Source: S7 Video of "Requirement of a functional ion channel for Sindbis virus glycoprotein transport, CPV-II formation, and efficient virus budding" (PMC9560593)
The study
The authors alter, replace or tag 6K, a small ion channel protein of Sindbis virus, and examine virus release, transport of the viral glycoproteins and virus-induced structures in infected cells.

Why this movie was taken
It is part of a live-imaging series on where 6K and the envelope glycoprotein E2 are in infected cells. A BHK-15 (baby hamster kidney) cell was electroporated with RNA of a dual-labelled virus and imaged 12 h later by confocal microscopy (60X oil objective, 37°C). Green is miniSOG fused near the N-terminus of 6K; red is mCherry at the N-terminus of E2; yellow or orange is overlap of the two colours. In this virus (ΔTF) the ribosomal slip site is mutated so that TF, a frameshift product sharing its N-terminal part with 6K, is not made. A companion movie shows the dual-labelled virus without this mutation. Single merged panel; no organelle marker. The printed clock runs from about 7 s to 6 min 6 s, about 1 s per frame. Scale bar 10 µm.

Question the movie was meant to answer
Where are 6K and E2 in the living cell, relative to each other, when TF is not made?

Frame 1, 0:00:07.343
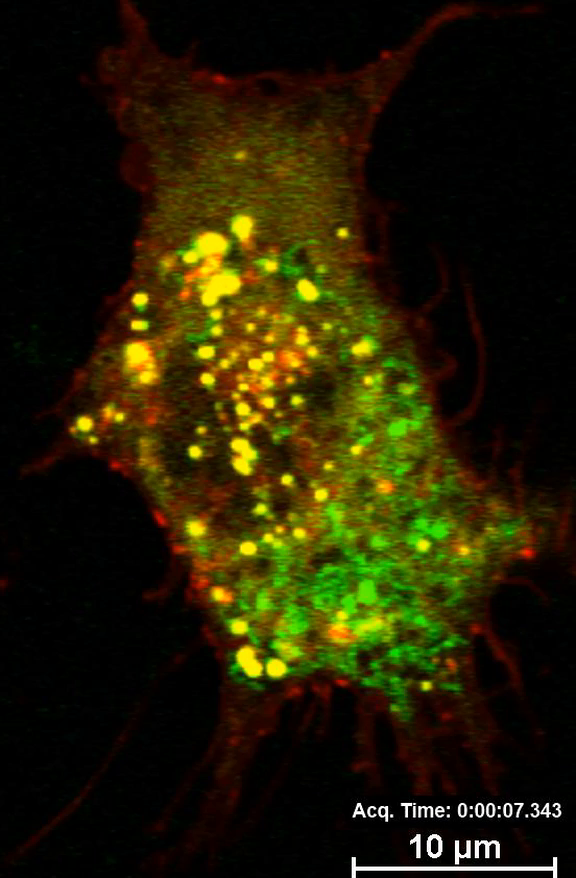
Sindbis virus has turned this BHK-15 cell into a factory for its envelope. The structural proteins are made as one polyprotein; after capsid cuts itself free, the remainder enters the ER membrane, where host signal peptidase releases 6K from between the E2 precursor and E1. The glycoproteins then normally travel through the Golgi to the plasma membrane, where E2's tail binds nucleocapsids and virions bud. 6K, a small ion channel, aids glycoprotein transport and release, but how is less clear. With TF absent, miniSOG reports 6K alone, so the movie asks how far 6K accompanies E2.

At 12 h, production is well advanced and the two proteins have partly separated. E2 has reached the cell surface: mCherry outlines the cell edge and its thin protrusions, where miniSOG is scarcely detectable. 6K dominates a patchy meshwork filling one side of the cytoplasm, probably ER-derived membrane, though no organelle marker confirms this. Both share round bodies, mostly about 1 µm across or less; the larger masses are probably several bodies touching. Many crowd among E2-rich patches over a dim oval that is probably the nucleus. These could be Golgi-derived carriers, virus-induced vacuoles, or endosomes and lysosomes; their near-saturated signal shows co-residence, not binding. One frame cannot show whether they are moving, or where.

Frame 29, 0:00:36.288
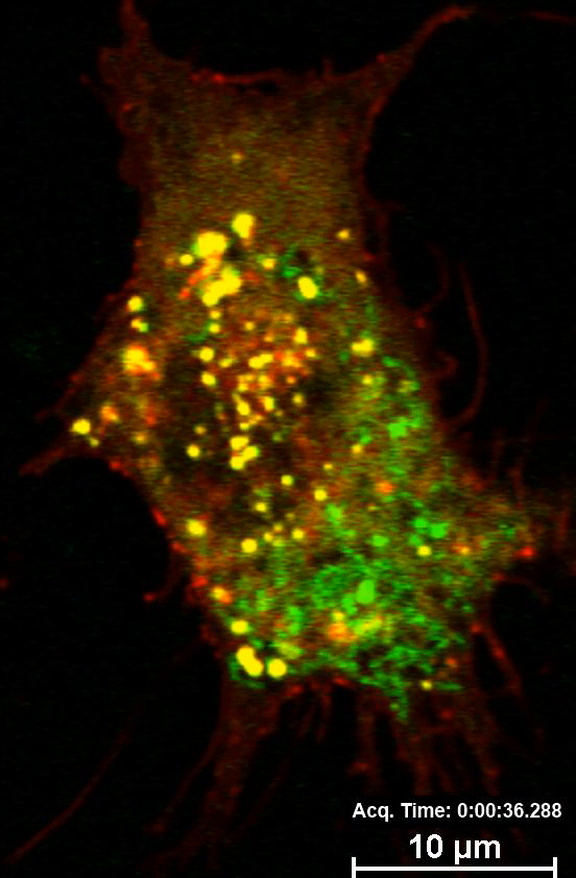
Over 29 s the shared 6K/E2 bodies are mostly held in place. The large ones barely move, while smaller ones in the cell centre jostle and regroup over less than about 1 µm, including a tight cluster whose members change arrangement without clearly fusing. This looks like confined movement of organelles tethered or crowded by the cytoskeleton and neighbouring membranes, rather than a steady stream of carriers to the surface.

One small body carrying both proteins appears near the cell margin in the last few seconds. It could have been transported there on microtubules or drifted into the focal plane; its path is not visible.

The 6K-rich meshwork reshapes its fine strands but keeps its territory, and E2 still marks the surface without obvious 6K. The separation is therefore stable on this timescale. MiniSOG already dims throughout the cell, by about 13% in the meshwork and 24% where its signal is diffuse, while mCherry there holds steady. A fall this broad and quick is more likely bleaching than loss of 6K.

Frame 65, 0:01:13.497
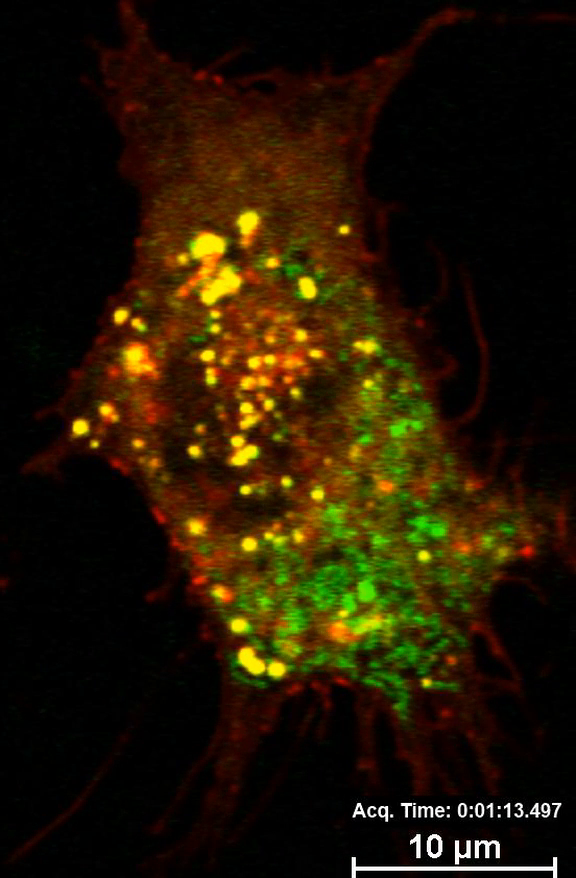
The shared 6K/E2 bodies show a second kind of motion, brief displacements between long pauses. Below the central cluster, one small body fades from about 0:43 as another brightens 0.9 µm away, nearer the cluster. Because each frame apparently averages about eight seconds, such a cross-fade is how one body jumping within a second or two would look; that is about 0.5 µm/s or more, as microtubule motors can manage. A faint curved strand runs from the cluster through the new position to the old one around 0:40–0:46. It may be a membrane tubule, or the averaged trace of a moving organelle. Near the margin opposite the 6K-rich meshwork, another body leaves its neighbour's side and creeps about 0.9 µm toward the cell edge at only some 25 nm/s, more like a tethered organelle than a sustained motor run. Neither visibly delivers cargo to the surface. A third, beside the far margin, fades, probably leaving the focal plane.

An E2-richer extension becomes clearer on one large body, while an E2-rich rod persists beside another. These could be tubules sorting E2 away from 6K, or simply adjacent carriers; no detachment is seen. At the upper cell edge an E2-bearing protrusion nearly 3 µm long comes into view from about 1:03, so the surface remains active, still without obvious 6K.

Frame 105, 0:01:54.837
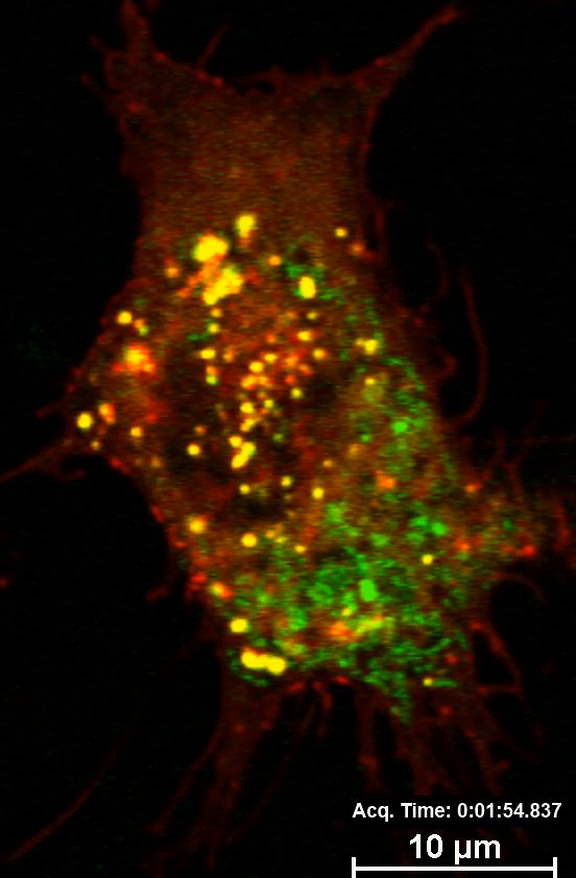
The shared 6K/E2 bodies still move mainly by local shuffling. The body that had crept toward the cell edge stops and now sits about 0.2 µm back from its outermost position. The cell edge beside it also draws in slightly, so this is a weak reversal, but it speaks against steady export and fits an organelle on a loose tether. Near the base of the 6K-rich territory, a large body closes on a pair that already touched, while the pair swings into line with it; the row shortens from about 2.8 to 2.5 µm. They may be docking, but merging cannot be told from contact here. The E2-rich rod by the large upper cluster stays in place, which weakens the idea of a tubule about to detach.

The E2-bearing surface is livelier: the protrusion at the upper edge swings upright, and another, on the side facing away from the 6K territory, lengthens by at least 1 µm and puts out a side branch that begins to curl. Changing focus could contribute. An E2-rich spot with little 6K also appears near the margin, its route unseen.

The 6K meshwork keeps its territory as diffuse miniSOG signal fades further, most likely through bleaching; weak 6K at the surface therefore becomes harder to exclude.

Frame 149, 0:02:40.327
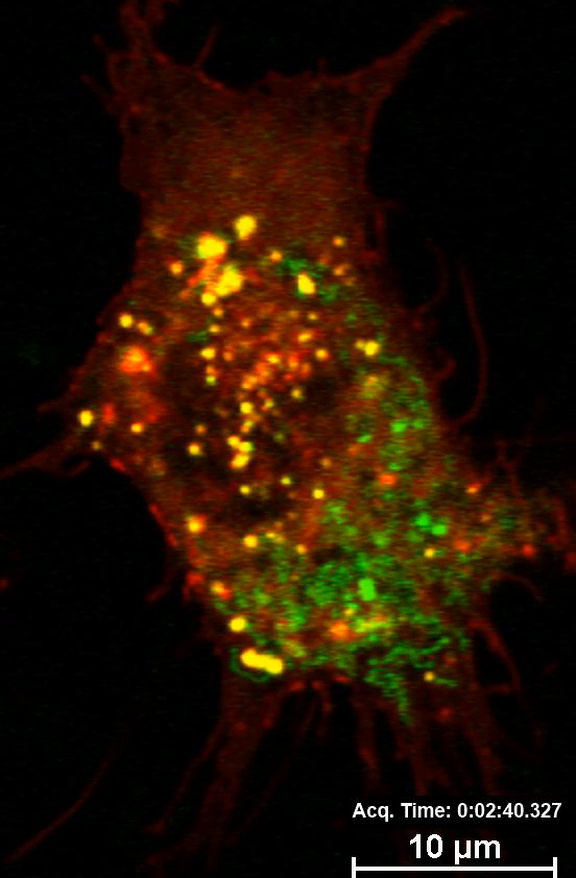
The shared 6K/E2 bodies remain confined, and no sustained run to the surface is visible. By about 2:17, a small body stands apart from the lower bright mass of the upper cluster, about 1.3 µm centre to centre. It may have split off or, just as likely, been a touching neighbour that shifted. The row of three at the base of the 6K territory has stayed in contact for these 45 s, so this is more than a passing encounter, though still not proof of fusion.

The bodies also now look less alike. As miniSOG fades, many in the central cluster look richer in E2, while those just below keep strong 6K signal. Bleaching probably exposes different starting 6K:E2 ratios that near-saturation had hidden; selective 6K removal is possible but not needed.

At the base, the 6K meshwork shows thin, winding strands, one curving beside the row. That fits tubular ER, but without a marker other organelles remain possible. E2 still outlines the surface without evident 6K. The largest surface movement is the side branch of one E2-bearing protrusion, which lengthens and curls back toward the cell edge, so the membrane there is being actively folded.

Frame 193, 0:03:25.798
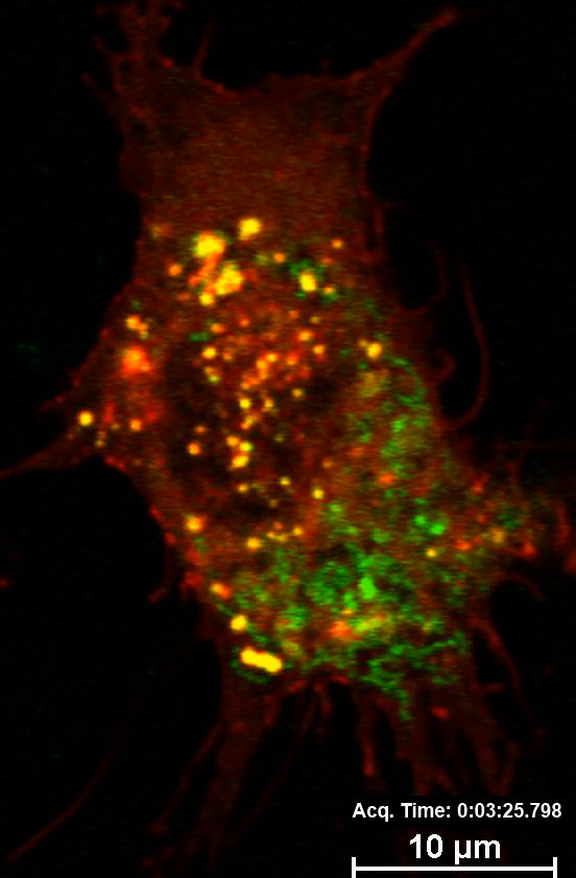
The shared 6K/E2 bodies are still confined, and the body that had crept toward the cell edge has turned inward. Probably the same one, it moves another 0.3–0.4 µm inward, mostly by about 3:03, and now sits in a tight group with its neighbour. It has not retraced its path: it ends about 1 µm along the margin from where it stood at 0:36. A loose tether or opposing motors still fit better than delivery to the surface. The row of three keeps its contact and length, so docking remains as likely as fusion.

Beside a large upper body, a curved strip of 6K-rich membrane gathers into a more compact patch, probably local ER-like remodelling around an organelle that itself barely moves. Near the margin beyond the 6K territory, a small body with both proteins becomes distinct, while another toward the cell base disappears; with neither path visible, focal drift may explain both.

The curled E2-bearing side branch reaches the cell edge by about 2:55, and the gap it encloses fills in by about 3:10. Surface membrane has folded back onto the cell, though whether it fused is not shown.

MiniSOG keeps fading, making many bodies look richer in E2. The persistent 6K meshwork and E2-marked surface favour bleaching over redistribution.

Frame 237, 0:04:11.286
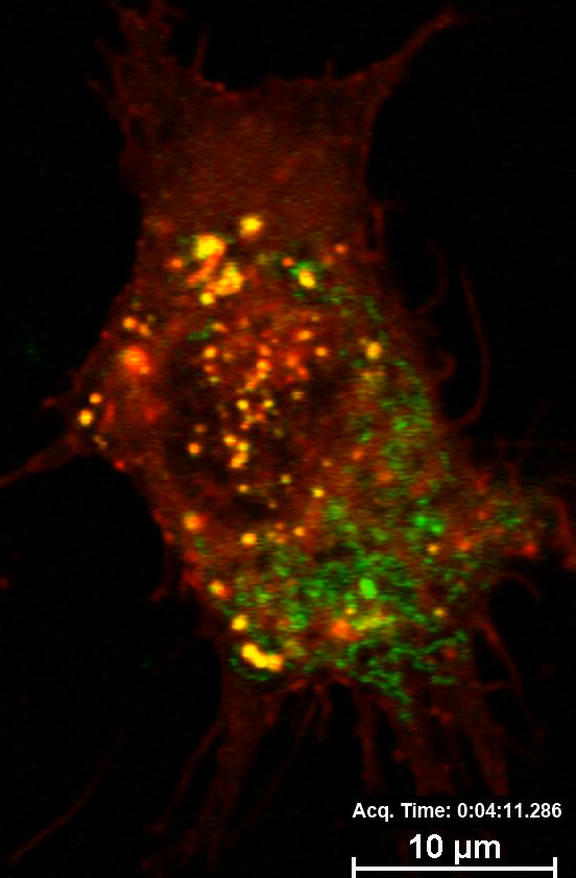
One small 6K/E2 body has now probably travelled about 2.3 µm toward the cell edge, the longest outward movement so far, so confinement does not hold for every body. On the side facing away from the 6K territory, it covers about 1.3 µm between roughly 3:31 and 3:38, nearly pauses beside an E2-rich rod until about 3:59, then moves outward again by about 0.9 µm within some 2 s. By 4:11 it sits about 1 µm from a larger, stationary marginal body. Steps of up to about 0.5 µm/s or more, divided by a long pause, suggest motor pulling, perhaps by kinesin on microtubules. Its stretched look during the steps is not evidence of deformation, because each frame apparently averages about eight seconds of positions; its identity is inferred across those steps. It keeps both signals and shows no fusion with the plasma membrane, so it could equally be an endosome or a secretory carrier.

The row of three at the base bends late but stays in contact, suggesting a flexible docked chain, although partial fusion remains possible. Most other bodies only jostle, and the 6K meshwork and E2-marked surface stay separate.

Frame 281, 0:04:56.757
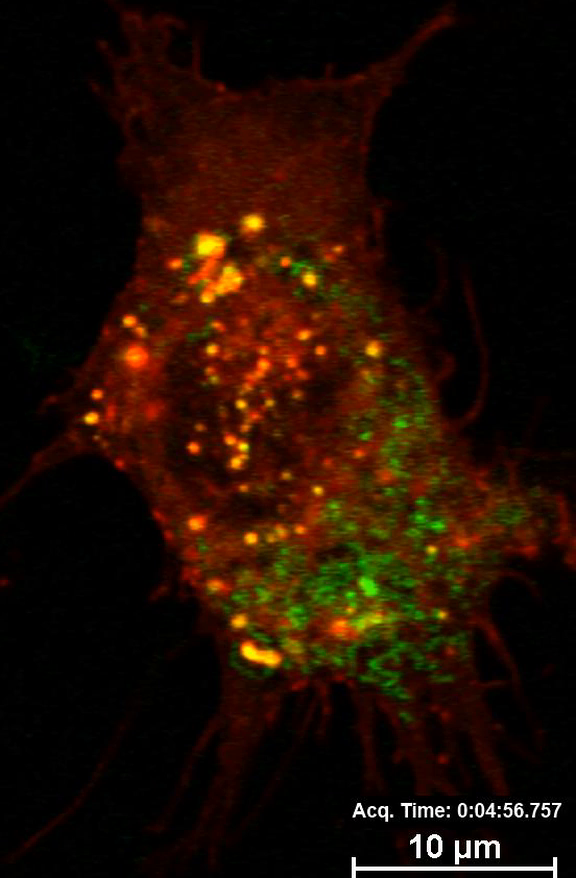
The small 6K/E2 body that had travelled outward has stopped short of the cell edge. It and its larger neighbour shift only about 0.2 µm over 45 s and stay roughly 1.1–1.2 µm apart. Its motor has probably disengaged, or cortical actin or a tether now holds it. It remains a compact body containing both proteins. Fusion with the plasma membrane would probably have spread its E2 into the surface, so this run did not end in visible delivery.

The row of three at the base stays together, and its lobes look less distinct at the end. Partial merging is now more plausible, though a small tilt or blur would look the same. Beside the large upper body, the compact patch of 6K-rich membrane loosens and shifts while the body barely moves, so that gathering was reversible, as expected of ER-like strands.

The central bodies only jostle, and the E2-rich rod persists. Despite further miniSOG fading, the 6K meshwork keeps its territory and E2 still marks the surface.

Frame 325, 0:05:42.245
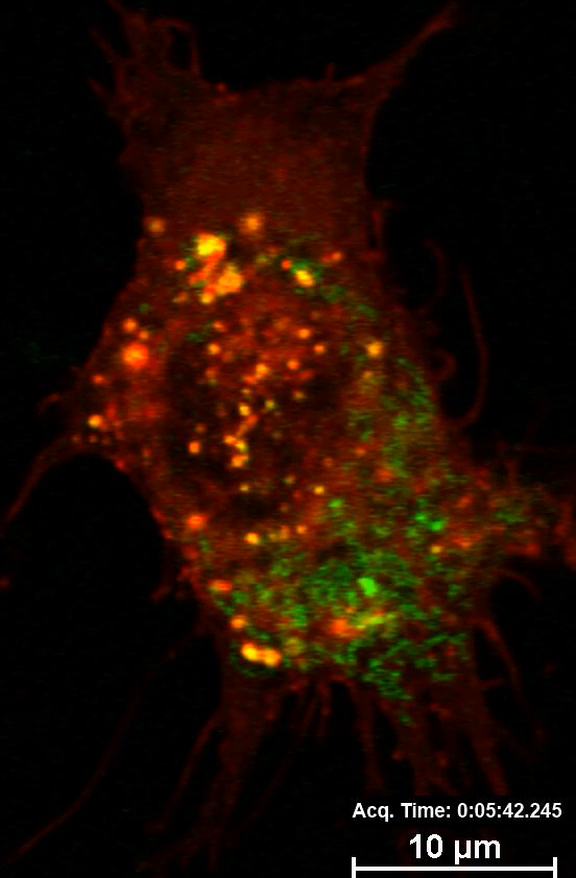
The small 6K/E2 body that had run outward probably moves again. It first dips toward its larger neighbour, narrowing their gap from about 1.2 to 0.95 µm. Between about 5:15 and 5:22 its signal then leaves that spot and returns about 0.9 µm farther along the margin, so the gap reaches 1.8 µm and later about 2.1 µm. The averaging of frames turns this shift into a cross-fade, so a single moving body is likely but not proven. Motion alongside the surface, with both signals still in one spot, suggests motor pulling or a loose cortical hold, and no delivery is seen.

In the lower central cluster, a straight E2-rich strand about 1.5 µm long becomes clear by 5:12, joins bodies that had looked beaded, and persists to the end of this interval. It could be a tubule between organelles, carrying less 6K than its ends, or carriers aligned on one microtubule.

The row at the base now shows two distinct lobes, which argues against complete merging, although two of the original three may have fused or overlap. The 6K meshwork and E2-marked surface remain separate. At the upper edge, the upright E2-bearing protrusion meets a neighbouring lobe by about 5:27 and closes a loop with it, so surface folds still rearrange.

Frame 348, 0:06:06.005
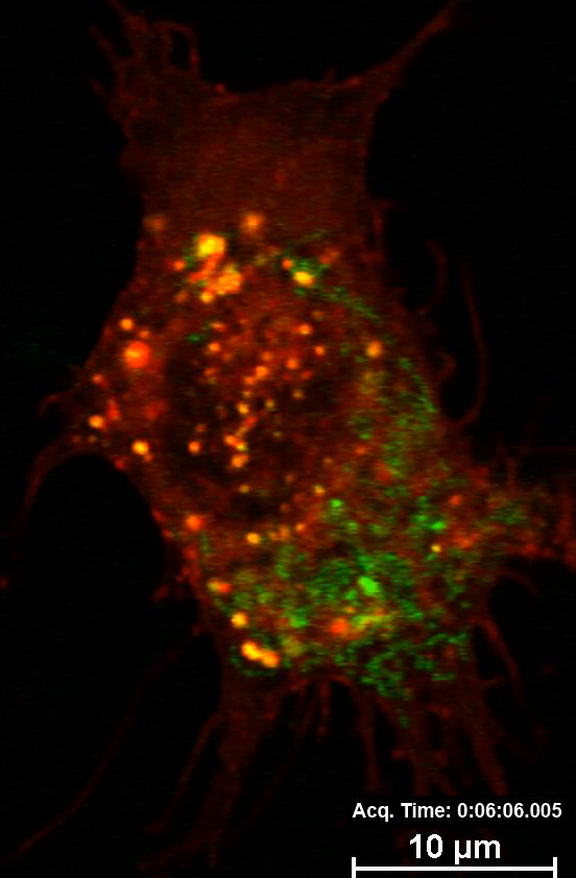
A body carrying both 6K and E2 has moved in beside the cell margin, on the side facing away from the 6K territory. It comes into view among E2-rich patches at about 5:47–5:50, shifts 0.8–1 µm toward the edge within a second or two at about 5:54, then holds still. It looks stretched until about 6:00 only because the averaged frames show both positions at once. So quick a step followed by rest fits a motor pull, although entry into focus could explain its first appearance. It stays compact, so no delivery to the surface is seen. The earlier traveller appears to have paused again, about 2 µm from its larger neighbour.

The E2-rich strand in the central cluster persists, as do the two lobes of the row at the base and the loop of E2-bearing membrane at the upper edge. A nearby E2-bearing protrusion bends, showing a flexible surface.

So without TF, 6K and E2 still share mobile bodies, while E2 marks the surface and 6K dominates internal, probably ER-derived, membranes. Whether losing TF alters this requires the companion movie.

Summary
Sindbis structural proteins enter the ER as one polyprotein; signal peptidase then frees 6K from between the E2 precursor and E1, and the glycoproteins normally travel through the Golgi to bud virus at the plasma membrane. At 12 h this cell already holds both proteins in a stable pattern. E2 marks the surface and protrusions, 6K dominates a one-sided, probably ER-derived meshwork, and both occupy round bodies.

Most bodies only jostle. Three at the cell base line up by 1:54 and stay in contact; two lobes remain distinct at 6:06. One small body crept outward about 0.9 µm by 1:13, then swung inward to its neighbour by 3:25, about 1 µm from its starting point. Others moved in quick steps: about 0.9 µm near 0:43, a probable 2.3 µm toward the edge in two steps between 3:31 and 4:01, with a further shift along the margin at 5:15–5:22, and about 0.8–1 µm at 5:54. No delivery to the surface was visible. E2-bearing protrusions kept folding; one side branch curled back onto the cell by 3:10. MiniSOG fell to about a third of its starting level, most likely through bleaching, as it also fades in the sister movies, while the 6K territory persisted.

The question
The movie answers this partly. Without TF, 6K and E2 coincide in round bodies, in the cell centre and near its margins, but much of each protein lies apart: 6K in the internal meshwork, E2 at the surface. The 0:07 frame shows this best, before fading; 1:13 confirms it, and 3:25–6:06 show that the separation lasts. A mainly internal 6K agrees with earlier work, in which TF rather than 6K reaches released particles (PMC5580485).

The companion movie with TF looks different: in its two cells, 6K and E2 overlap through a shared reticular network (pixel correlation about 0.9, against 0.5 here, leaving out saturated pixels), with E2 alone again at the margins. One field of each, possibly at different stages or focal planes, cannot show that losing TF is the cause.

Weak 6K at the surface cannot be excluded, especially late. Near-saturated signal shows shared location at confocal resolution, not binding. A sister movie with an ER marker places 6K in ER when TF is present, but here the compartments are unidentified, and a meshwork poor in E2 is not certainly ER.

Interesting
1. As miniSOG fades, central bodies look E2-rich while others, including the basal row, keep more 6K (1:13 versus 4:56). The bodies may have different compositions or identities. Confidence is moderate that they differ, low on why; acidity or uneven bleaching could contribute. Test with unsaturated ratio imaging, bleaching controls, and Golgi, Rab and LAMP1 markers.

2. Bodies carrying both proteins move in stop-and-go steps near the margin without visible delivery (3:31–5:54). The fastest cover about 0.9 µm within some 2 s, blurred because each frame apparently averages eight seconds. They could be secretory carriers held at the cortex, Golgi-derived vacuoles of the kind alphaviruses induce (CPV-II, PMC9500387), or endosomes. Confidence is moderate for motor-driven movement, low for identity. Test with unaveraged, faster 3D imaging, nocodazole or actin disruption, labelled endocytic cargo, and TIRF with a pH-sensitive E2 tag to detect fusion.

3. Three bodies at the base, two already touching at the start, gather and remain joined (1:54 to 6:06), perhaps by docking or partial fusion into larger vacuoles. Confidence is high for prolonged contact, low for fusion. Test by photoactivating one body's contents and watching for transfer, then by correlative electron microscopy, using miniSOG to generate contrast.

